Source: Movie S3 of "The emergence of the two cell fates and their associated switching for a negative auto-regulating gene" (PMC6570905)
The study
The authors built a self-repressing gene circuit in E. coli MG1655. A single chromosomal copy of a Ptet promoter drives TetR, the repressor of that same promoter, fused to the yellow fluorescent protein Venus. The inducer aTc binds TetR and releases it from the DNA. They measure how expression varies between cells and over time at different aTc doses.

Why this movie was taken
It is one of the time-lapse recordings used to follow TetR-Venus in living cells. The strain is MG::PR-8T (a mutated operator with reduced TetR affinity), continuously induced with 50 ng/mL aTc, a low dose compared with the other movies (1500 ng/mL), presumably on an M9 agarose pad in a flow chamber at 37 °C as for those. Single greyscale panel, apparently the Venus fluorescence channel (514 nm excitation, wide-field, 100x oil objective); brighter means more TetR-Venus. One image every 8 min, 112 min in total according to the caption; no clock or scale bar is visible in the frames checked.

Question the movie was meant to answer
At this inducer dose, how does TetR-Venus fluorescence compare between individual cells, and does it change over time?

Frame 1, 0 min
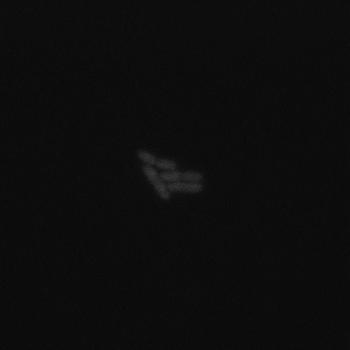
Each of these E. coli cells carries a single chromosomal gene that polices itself: Ptet drives TetR-Venus, and TetR dimers bind the operator in Ptet and block their own transcription. aTc enters the cell, binds TetR and loosens its grip on DNA, so output depends on how much repressor remains free. In this strain the mutated operator holds TetR less tightly, so more free repressor should be needed to shut the promoter. Venus-tagged TetR is probably stable, as a GFP variant is in other E. coli work, where division dilutes it without measurable degradation (PMC2377270), so its level would fall mainly by dilution as cells grow; a steady level then means synthesis keeps pace with growth. The movie asks whether 50 ng/mL aTc gives every cell a similar level, and whether that level holds as lineages expand.

At the start, a microcolony of roughly six or seven rods, probably close relatives, already contains TetR-Venus: all are dimly but clearly above background, with no bright outlier or dark cell. The protein fills the cytoplasm, as expected for a soluble repressor present well beyond its few operator copies. Several rods lie end to end, suggesting recent divisions. The cells therefore look partly induced and similar to one another, although one frame cannot show whether expression is steady.

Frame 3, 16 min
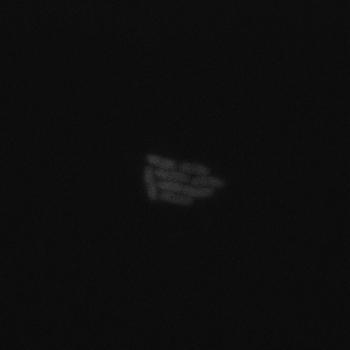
The cells are growing while holding their TetR-Venus level, so synthesis appears to be keeping pace with dilution. Nearly every rod has lengthened since the start, and the colony covers clearly more area. If Ptet had shut off, a stable repressor would have thinned by a similar factor and the rods would look visibly dimmer, yet their brightness is about the same. Wide-field glow from packed neighbours could hide a small fall.

The long oblique rod at the colony's edge resolved into two within the first 8 min: its far half swung beneath the others while its sister stayed at the side. Growth and contact with neighbours probably pushed it into alignment. The lowest pair's long rod now shows a faint midpoint dip, perhaps a forming septum. The separated sisters remain similarly bright, as expected when abundant cytoplasmic protein is shared by volume. No cell has become an outlier, but 16 min is probably less than one generation.

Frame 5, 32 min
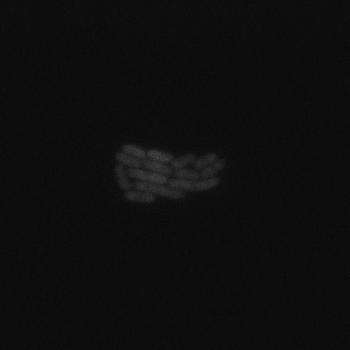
The colony has gone through a burst of nearly synchronous division while TetR-Venus stays close to its earlier level. By 24 min the top rods and the side rod had each split, and the faint midpoint dip in the long lower rod had become a clear break, so it was probably a septum. About eight rods have become roughly fourteen to sixteen, which fits close relatives still near the same cell-cycle stage. Division itself only partitions TetR-Venus. The real dilution comes from growth, and because the enlarged colony has not dimmed in proportion, Ptet must still be making repressor.

Clear differences between cells now appear: one rod in the upper row is roughly 40% brighter than a typical cell and the rods around it are also raised, while its neighbour in the adjoining pair is somewhat dimmer than typical and the curved side rod about a fifth dimmer. This could be expression noise between lineages, but tilt, focus or glow from packed neighbours could also explain part of it. Growth keeps rearranging the cells: the side rod's lower daughter has swung beneath its neighbours, and the adjoining pair has buckled.

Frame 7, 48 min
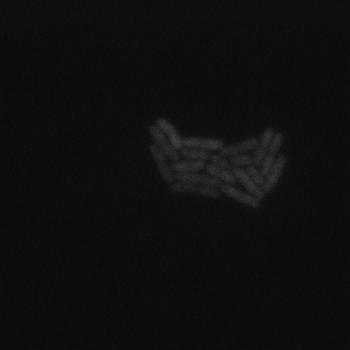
The cells keep making TetR-Venus as they grow: the typical level is nearly the same as at 32 min, although the colony has enlarged by about two-thirds. The brightest upper-row rod has lengthened by more than half and lost only about a fifth of its signal. A complete stop in synthesis of a stable repressor should have cost more than a third, so Ptet is still active in that cell too, just below the rate needed to hold its earlier excess; a focus change could also contribute.

Cell-to-cell differences persist but shift between cells. That upper-row rod now stands out less, which suits transient noise or a focus effect, while the bent rod at the colony's upturned end has become the brightest, about 30% above typical, and its inner half is brighter still. The bottom-row rods look dimmer than those above.

A long rod in the middle row had divided by 40 min, and there are now a little over twenty rods, many long and undivided, so elongation dominates this interval. Their growth probably builds the pressure that buckles the rows: the colony's ends turn upward, led by rods at one end that swung upright by 40 min.

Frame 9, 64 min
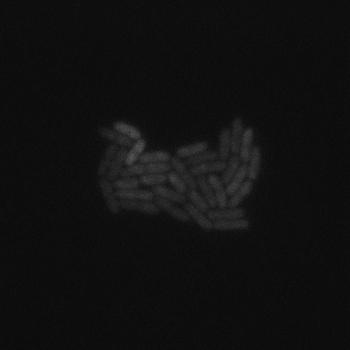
A lineage difference in TetR-Venus has now emerged. The bent rod at the colony's upturned end divided by 56 min, when its two daughters were already the brightest cells at about 1.45 times the typical level; by 64 min they have reached about 1.6 times, while the rod alongside them and the end-cap cells are among the dimmest. Division alone cannot raise concentration, so this lineage probably made repressor faster than it diluted it, starting before or around the split. The sisters' exposed position should reduce neighbour glow, though focus may exaggerate the contrast. Extra TetR should eventually brake Ptet, but a weakened operator may let such excursions last longer; that is a guess.

Other cells vary around a typical level that has held or risen slightly since 48 min, even though rods have risen from a little over twenty to about thirty-five in a second division wave. Sustained shutoff would have dimmed them noticeably. Colony area has been doubling about every 23 min, which sets the rate at which synthesis must replace the protein. Daughters slide and pivot as they grow, fanning the opposite end upright and deepening the notch between the ends.

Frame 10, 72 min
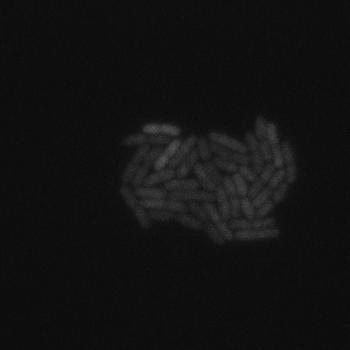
The high TetR-Venus level in the two bright sisters is being sustained. Both rods have lengthened, by more than a quarter, yet remain the brightest cells at close to their earlier brightness, so Ptet must have kept making repressor through that growth. The upper sister pivoted without losing its lead, which makes tilt or focus a weaker explanation. It also has a dip at mid-cell, perhaps a new septum. The dim rod alongside seems to have divided, and both products stay dim even though they touch the bright cell, so neighbour glow does not set these differences. Their contrast probably reflects inherited protein plus slow feedback correction.

Elsewhere the level is roughly steady as the colony grows to perhaps forty-five to fifty rods, with one of the lowest pair now apparently split. The notch I described as deepening is now filling: rods beside the lower bright sister swung oblique and were pushed into the gap, probably by growth pressure from within.

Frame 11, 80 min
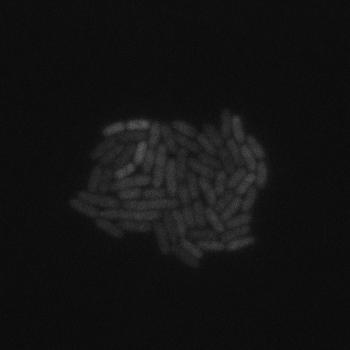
The high TetR-Venus state has passed intact to a third generation. Both bright sisters have divided, so the mid-cell dip in the upper one was indeed a septum, and their four daughters are now the brightest cells in the colony. Their brightness is similar to, or only slightly below, their mothers', as expected when cytoplasmic repressor is shared by volume and Ptet largely keeps up with growth. The bent ancestor split by 56 min, so the excess has lasted about one cell cycle. The rods between the two bright pairs remain dim, which favours inherited differences in protein or promoter output over uneven aTc exposure.

Other lineages still hold a low, roughly steady level as the colony reaches about sixty rods. The lowest rod has split into two that bend apart. Elongating middle-row cells have probably pushed the steep end-cap rods outward and flatter, while rods turning upright nearly close the notch.

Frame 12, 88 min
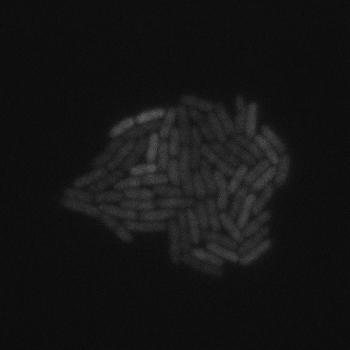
The high-TetR-Venus lineage is keeping both its lead and its level. All four granddaughters of the bent ancestor have lengthened by roughly a quarter and remain the brightest cells, at about 1.6 times the typical level as before. One of the inner pair is slightly dimmer than at 80 min and the other slightly brighter, so the pair as a whole has not changed. If synthesis had stopped, that much growth would have diluted them by about a fifth, so Ptet in these cells is still making TetR at close to the rate needed to offset growth, and any brake from the extra repressor is not yet visible.

Other lineages stay lower and roughly steady, although several rods on the opposite side are now about a quarter to a third above typical. The two long middle-row rods and a long upright rod nearby have divided, bringing the colony to perhaps seventy-five to eighty cells, and their daughters match each other in brightness.

Growth keeps reshaping the colony. The notch between the ends is now nearly filled, and rods along the flank of the end cap have turned oblique, so that end tapers more smoothly to a point. At the opposite lower edge, two rods formerly in line have buckled into a V, probably under compression.

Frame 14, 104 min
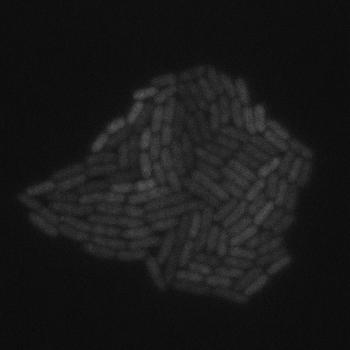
The bright lineage is starting to relax toward the level of its relatives. All four granddaughters of the bent ancestor have divided, two of them by 96 min, giving eight great-granddaughters: four stretched along the colony's edge and four inside. Both groups remain among the brightest cells but are about 6–8% dimmer than their mothers at 88 min, at roughly 1.45 times the typical level. Growth over these 16 min would have cost about 40% without synthesis, so Ptet is still making TetR, just below the rate needed to hold the excess. This fits negative feedback, though bleaching or focus could contribute.

This lineage has split by 56, 80 and 104 min, a cycle of about 24 min or slightly less, which matches the doubling of the colony's area. It is no longer alone: several rods outside it, on the opposite side of the colony, now shine about as brightly as its members, so raised expression is not confined to one family. Many other rods divided, bringing the colony to roughly 130 cells at a broadly steady typical level. The outer bright daughters pivoted apart as the colony's edge expanded, while growth partly filled the lower notch.

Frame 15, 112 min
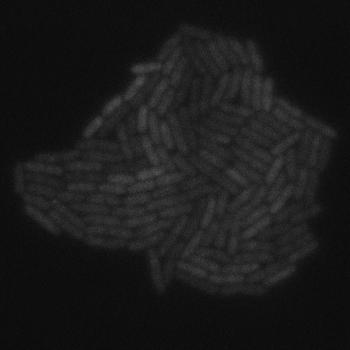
The bright lineage is still converging on its relatives, and the excess TetR-Venus has not been renewed. Its four edge cells have lengthened by roughly a fifth and are about 14% dimmer than at 104 min, while the inner four lost only about 8%; all remain above typical, now by about a third. Growth alone could account for a drop this size. However, the whole colony also looks a little dimmer and softer, especially its upper lobe, so a focus change probably contributes and I cannot assign the fall to repression.

No other cell has switched to a distinctly high or dark state, and the raised rods on the opposite side have slipped as well. At this dose, TetR-Venus therefore stays broadly steady in the typical cell, with moderate, inherited differences; the clearest excess held from about 64 to 88 min and then partly faded over roughly one generation. That fits feedback, but dilution after a random burst could look similar.

Elongation dominates this interval. The upper lobe pushes outward and lower-edge rods bow around the colony, while a rod now lies crosswise at the formerly pointed end, blunting it.

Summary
Each E. coli cell makes TetR-Venus from a Ptet promoter that TetR itself represses. aTc relieves this repression, and the mutated operator should weaken it further. If the fusion is stable, as it probably is, its level reflects synthesis against dilution by growth. At 0 min, six or seven related rods were already dimly fluorescent. By 104 min they had become roughly 130, and colony area had doubled about every 23 min, more than four doublings, with typical brightness broadly unchanged. Without synthesis, less than one-sixteenth of the starting concentration would remain, so Ptet must have stayed active. Cells were similar at first, with clearer differences by 32 min. One rod led slightly at 48 min; its two daughters were the brightest cells by 56 min and about 1.6 times typical at 64 min. Their four daughters inherited the excess by 80 min and held it at 88 min; the eight cells of the next generation had begun to lose it by 104 min and were about a third above typical at 112 min. By 104 min several rods on the opposite side were about as bright. Meanwhile, growing rods pushed, pivoted and buckled the colony into patches of aligned cells.

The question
At 50 ng/mL aTc, most cells hold a comparable TetR-Venus level whose typical value changes little over 112 min, and no cell switches to a distinctly high or dark state. Variation is moderate and shared among relatives. Cells look most alike at 0–16 min; the spread is visible by 32 min, larger from 56 min and then roughly stable until it narrows a little at 112 min, with the brightest cells at about 1.4–1.8 times typical. The movie answers partly: the rough steadiness is clear, but neighbour glow blurs the spread, so exact cell-to-cell noise is not established. Focus and bleaching limit comparison too, especially at 112 min. One colony at one dose cannot show that feedback or the weakened operator causes this behaviour.

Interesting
1. The brightest lineage built up its excess by 64 min, kept it for about one cell cycle to 88 min, then partly lost it. This could be a burst of synthesis remembered through stable protein, with synthesis continuing through the plateau. I am confident of the inheritance, but not of the cause. Bright groups of neighbouring cells, probably lineages, also arise in the companion recordings at 1500 ng/mL, so they are not special to this dose. Tracking lineages to measure synthesis rate and decay, alongside a strain without feedback and a second constitutive reporter, would separate feedback from dilution and from general expression noise.

2. Dim rods lay between and touched the bright cells at 72–88 min. Neighbours sharing an environment can therefore differ, which argues against local aTc gradients. I am fairly confident. A second, identical promoter driving another fluorescent protein would show whether the difference is specific to Ptet or affects the whole cell.

3. The colony buckled and sorted into aligned patches, nearly filling one notch by 88 min while bays remained or formed elsewhere. Growth pressure and adhesion probably drive this; the rearrangement is clear, the forces are not. Varying agarose stiffness or removing adhesins while tracking cell orientation would test it.

